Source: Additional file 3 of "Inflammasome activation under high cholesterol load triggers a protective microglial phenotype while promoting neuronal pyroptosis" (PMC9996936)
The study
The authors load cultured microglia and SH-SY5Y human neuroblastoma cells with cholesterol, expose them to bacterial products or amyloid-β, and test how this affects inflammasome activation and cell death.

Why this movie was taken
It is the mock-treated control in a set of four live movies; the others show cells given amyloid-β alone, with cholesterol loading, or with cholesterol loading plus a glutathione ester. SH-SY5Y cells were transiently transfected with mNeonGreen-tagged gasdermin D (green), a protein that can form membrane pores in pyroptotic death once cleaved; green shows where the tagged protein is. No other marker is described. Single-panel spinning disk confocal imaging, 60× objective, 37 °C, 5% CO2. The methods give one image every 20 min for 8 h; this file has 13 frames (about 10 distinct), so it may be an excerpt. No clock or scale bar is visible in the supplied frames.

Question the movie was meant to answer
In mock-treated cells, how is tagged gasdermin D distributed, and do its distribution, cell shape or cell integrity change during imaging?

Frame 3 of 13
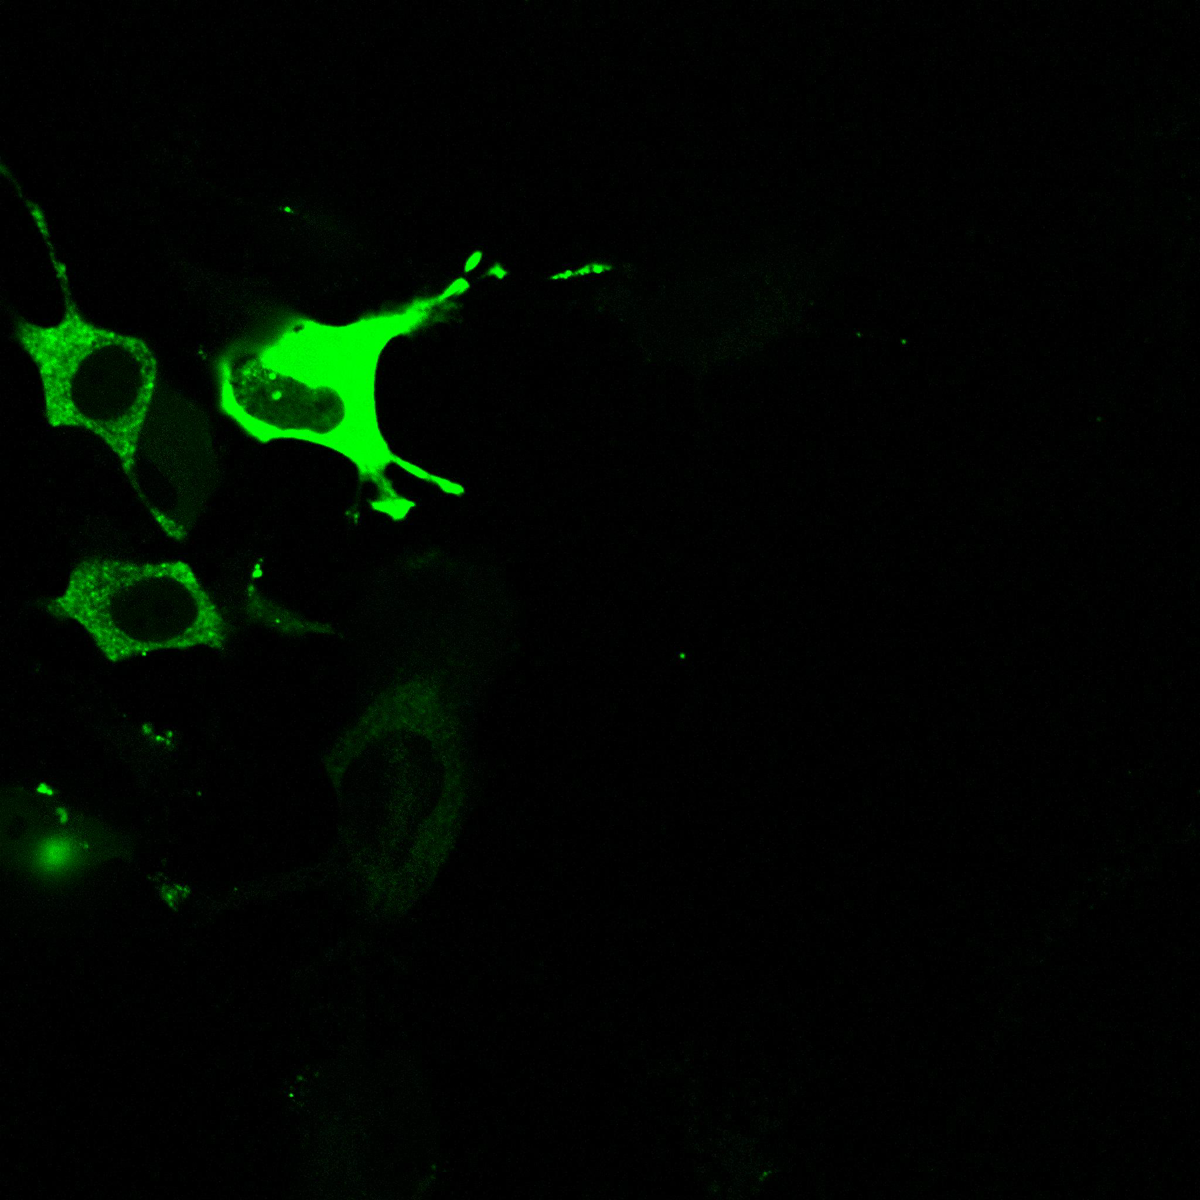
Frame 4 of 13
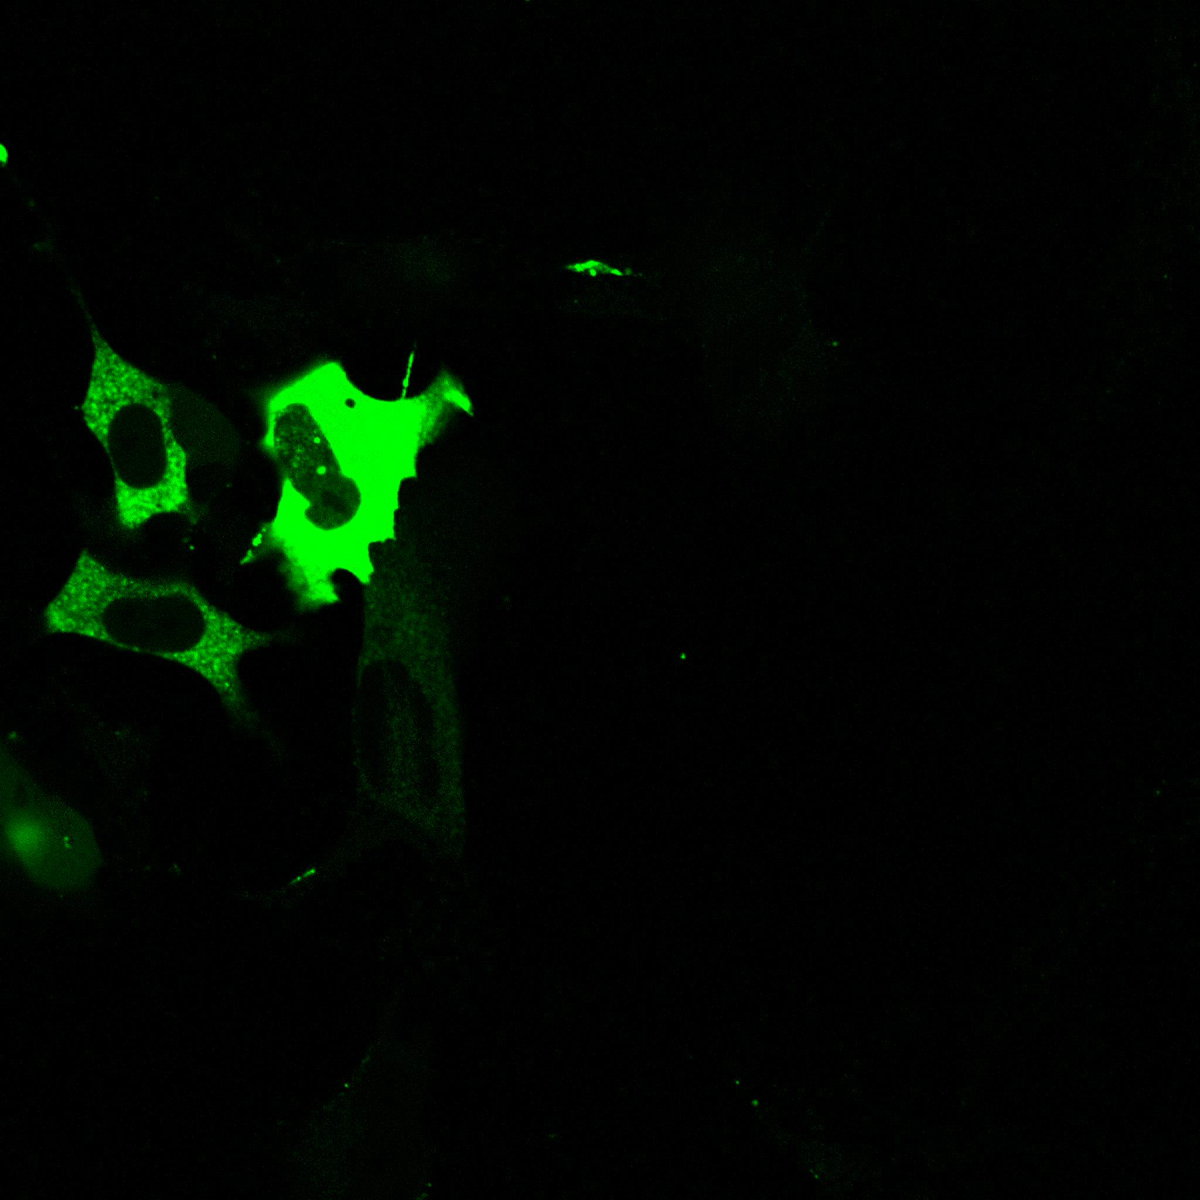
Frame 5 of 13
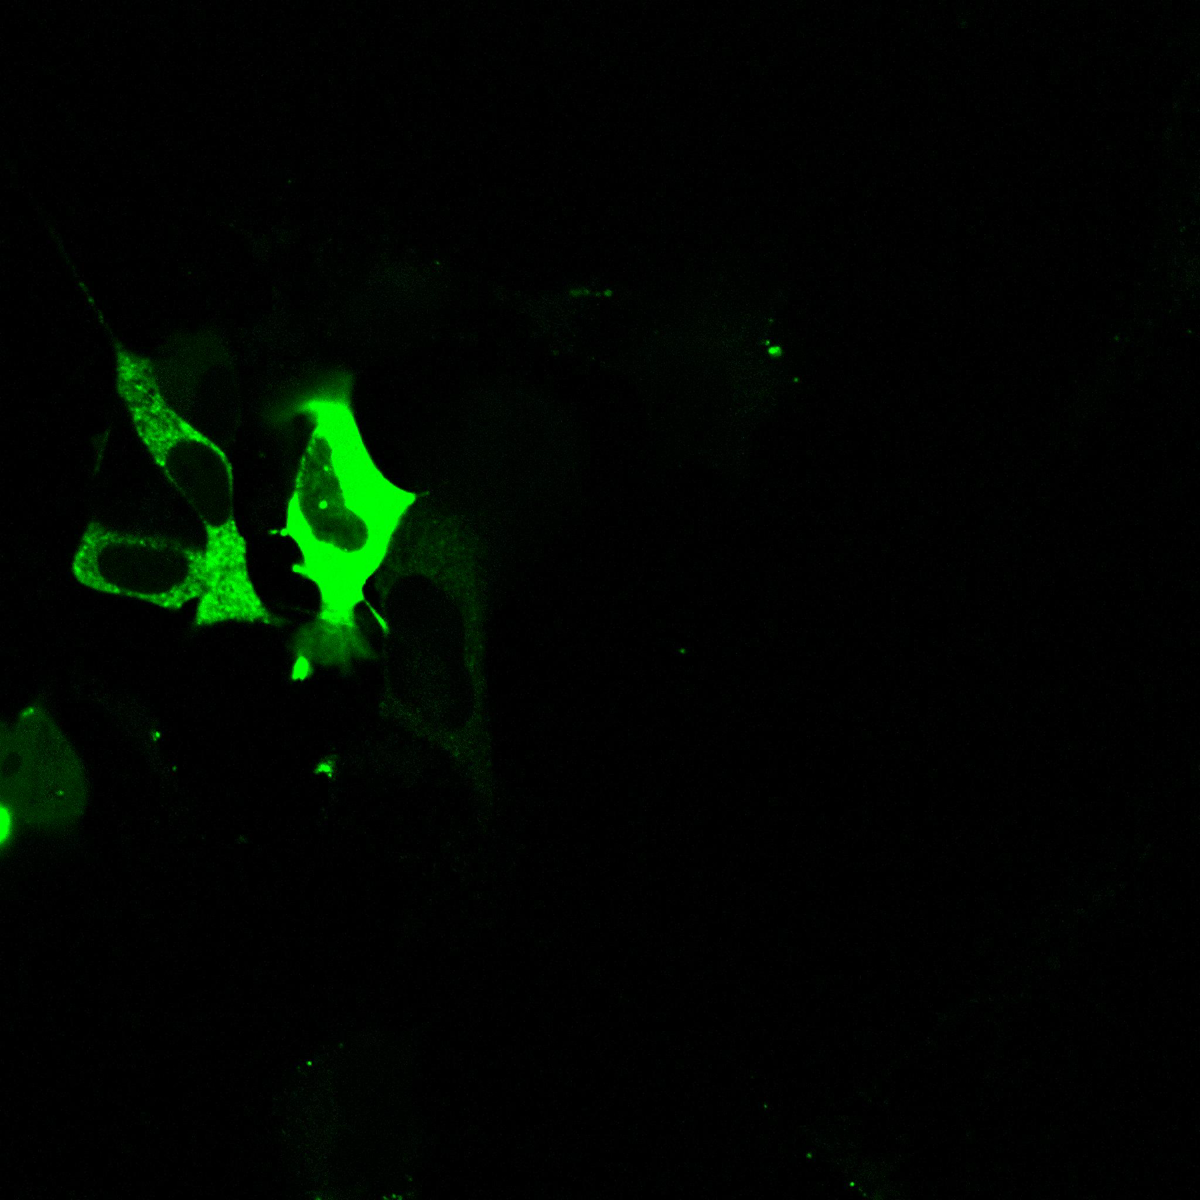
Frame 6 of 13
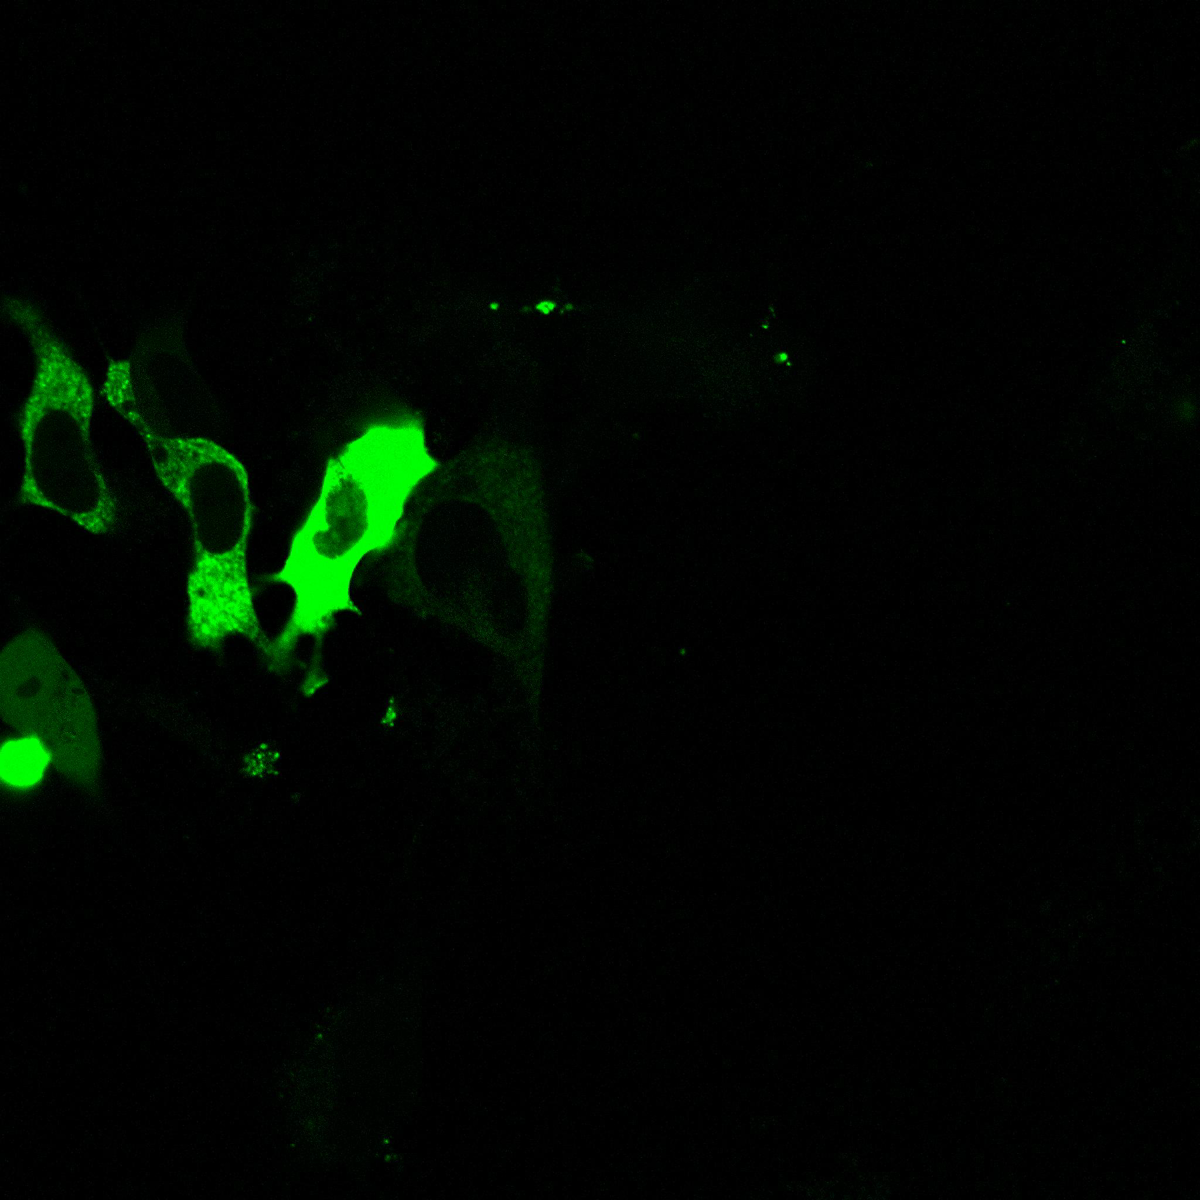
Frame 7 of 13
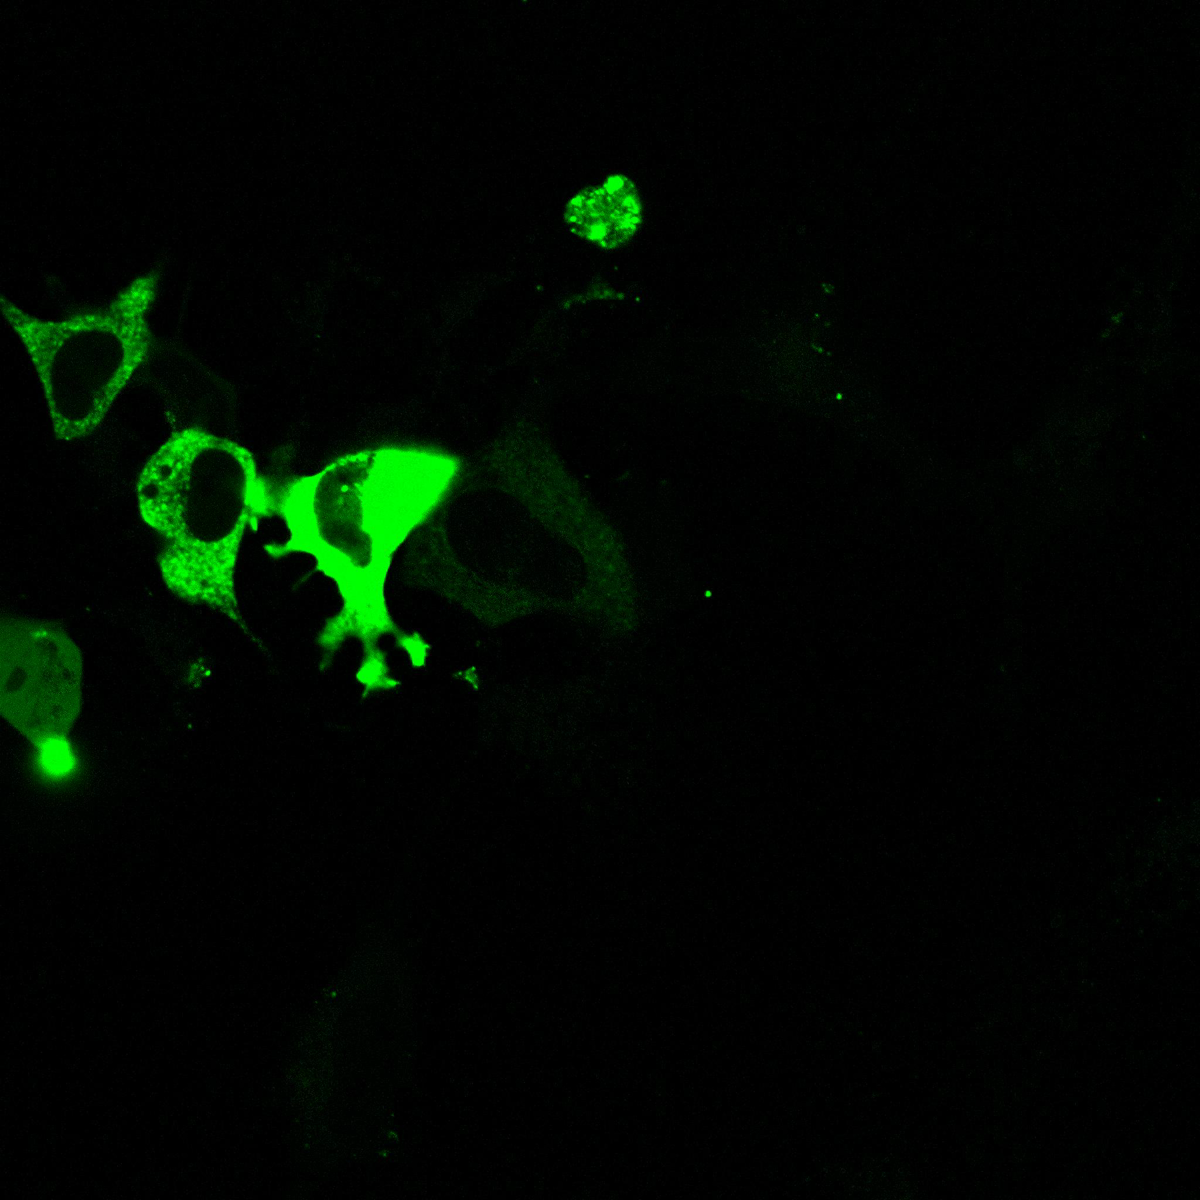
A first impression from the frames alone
One intact cell carries evenly spread tag, including where a nucleus should be, and brightens with time. Seen: this cell has smooth signal with no clear nuclear exclusion, only small dark patches, while the moderate expressers stay granular with empty nuclei. It brightens over frames 5-12 and changes from an oval to an angular spindle without emptying. Known: full-length fusion should enter the nucleus poorly, whereas free mNeonGreen could enter. Inference: it may hold free tag, a truncated product, or fusion that has lost nuclear exclusion. It matters because mock treatment alone yields two distribution classes, so diffuse signal in treated cells could be misread as gasdermin D activation. Focus or movement into the field could explain part of the brightening.

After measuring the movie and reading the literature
One control cell's nucleus fills with tagged gasdermin
In the untreated control movie, 1 of the 6 cells that could be judged spreads its gasdermin D tag evenly with no dark nucleus while brightening about eightfold over frames 3-12; the other 5 keep the nucleus darker, and why this cell differs was not tested.

What cannot be tested comes first: the movie has no nuclear dye, z-stack, free-tag control or blot, so the cause of this pattern stays open.

What is seen is clear but small. Of 6 assessable cells in the mock movie, 1 lacks a dark nucleus. The other 5 (two moderate, the brightest, two dim) show darker nuclei. The odd cell lies at the left edge, lower half, not at the lower edge. It contains a persistent dark body resembling a nucleolus; signal around that body is nearly flat outwards in frames 3, 6-8 and 11-13. Hand-placed regions give nucleus/cytoplasm ratios of 0.94-1.15, against 0.06-0.16 in moderate neighbours. Frames 9-10 are brighter around the dark body by 1.2-1.3 times, so the spread is not perfectly even.

It brightens from 17 to 132 grey levels over frames 3-12, about 8-fold and almost linearly, then levels off. It was already present in frame 1, so entry into the field is not the explanation. Gain of reporter is the simplest reading; narrowing of the cell, focus and glare could contribute, and one neighbour also varies by about half.

Several results narrow the first reader's account. Smooth texture does not mark free tag, because a small dim smooth cell has a clear dark nucleus. Low expression alone is unlikely to explain the fill, since both dim cells have darker nuclei, but signal overlying the large dim nucleus shows how out-of-plane cytoplasm can mislead. Two strict classes are not supported: two Abeta cells and one GSHee cell (or touching pair) show intermediate or changing ratios. None of the 3 other movies repeats the full combination, and CHO+Abeta cannot be judged.

My best guess, a shorter tag-bearing product in a cell raising its expression, is inference. Altered transport of intact fusion is a serious rival. Activation is unlikely: the cell does not swell, empty or form a ring of puncta.

The paper describes cytosolic tag, and Fig. 6d is cropped so that this cell is largely left out; the supplement text does not discuss it. The nearest opened paper, PMC9943860, shows an internally mNEON-tagged gasdermin chimera diffuse in resting cytoplasm. What remains new is one transfected SH-SY5Y cell with a filled nucleus, a familiar sort of reporter variation. Diffuse tag alone should not be read as activation, though the paper relies on puncta and death rather than diffuse signal.

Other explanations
1. Intact fusion with different nuclear transport or retention (about 25%). For: intermediate N/C in 2 Abeta cells and the GSHee cell. Against: 5 of 6 mock cells exclude it.
2. Focus, thickness or glare explaining much of brightening or fill (about 12%). For: the cell becomes narrower as it brightens; frames 9-10 are brighter centrally; the large dim cell shows that signal above or below a nucleus can fill it; glare in frames 1-7. Against: nucleolar contrast stays 0.44-0.64, visible from frame 1, profile flat in many frames.
3. Caspase-cut tag-bearing fragment without pore activity (about 7%). For: caspase-3/7 cut at Asp87 (abstract, PMC12796841). Against: cell stays spread; tag position in this plasmid unverified.
4. Post-mitotic mixing (about 7%). For: would fill a nucleus. Against: perinucleolar signal rises with the cell (19 to 135, frames 3-12); no division seen.
5. Inflammatory-caspase activation (about 3%). Against: no swelling, emptying or ring of puncta.
6. Autofluorescence (about 1%). Against: steady rise to transfected-cell brightness.

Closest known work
Nearest opened: PMC9943860 (passages). Same: mNEON inside a gasdermin linker; unstimulated tag diffuse in cytoplasm. Differs: GSDMA/D chimera, stable THP-1 cells; passages do not report a nuclear-filled cell. Left as new: one unstimulated, transiently transfected SH-SY5Y cell with nuclear-level signal.
PMC11427689 (opened, passages): GSDMD with mNeonGreen after residue 270; no resting nuclear tag described in the passages read.
PMC12518871 (opened, passages): C-terminal fragment only in cytoplasm, N-terminal in cytoplasm, membrane and cytoskeleton; this speaks against either fragment going to the nucleus, but they carry Flag/HA tags.
PMC12501301, PMC8748731 (opened): nothing matching.
PMC6304467 (abstract only): truncated BRAF in nucleus and cytoplasm, an analogue.
PMC12796841 (abstract only): Asp87 cut, no localisation.
PMC5592657, PMC6462819: not available. All 10 searches used; absence is not proof.

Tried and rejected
Two distribution classes: not supported as stated; 1 of 6 mock cells is diffuse, and 3 measured cells in 2 other movies are intermediate or changing. Smooth texture as a marker of free tag: rejected by the small dim smooth cell with a dark nucleus. Low expression as sufficient cause: made unlikely by two dim cells, with the overlying-signal caveat. Field entry as main cause: rejected, cell present from frame 1. My earlier statement that brightening exceeded 15-fold: narrowed to about 8-fold over frames 3-12. Earlier claim that neighbours do not rise at all in step: narrowed, one varies 94-143. Discarded: frame-6 zero and the frame-3 hole at (155,484) as automatic nuclei (gaps or uncertain), three of four small-dim/outside ROIs placed off target, Abeta ROIs in frames 1, 8, 9, 10, 13 that span edges or neighbours. Without those, the Abeta left cell reads 1.03, 0.64, 0.58, 0.52 in frames 2, 6, 7, 11, which may be a focus change. Late GSHee cytoplasm is saturated, so those ratios are upper bounds.

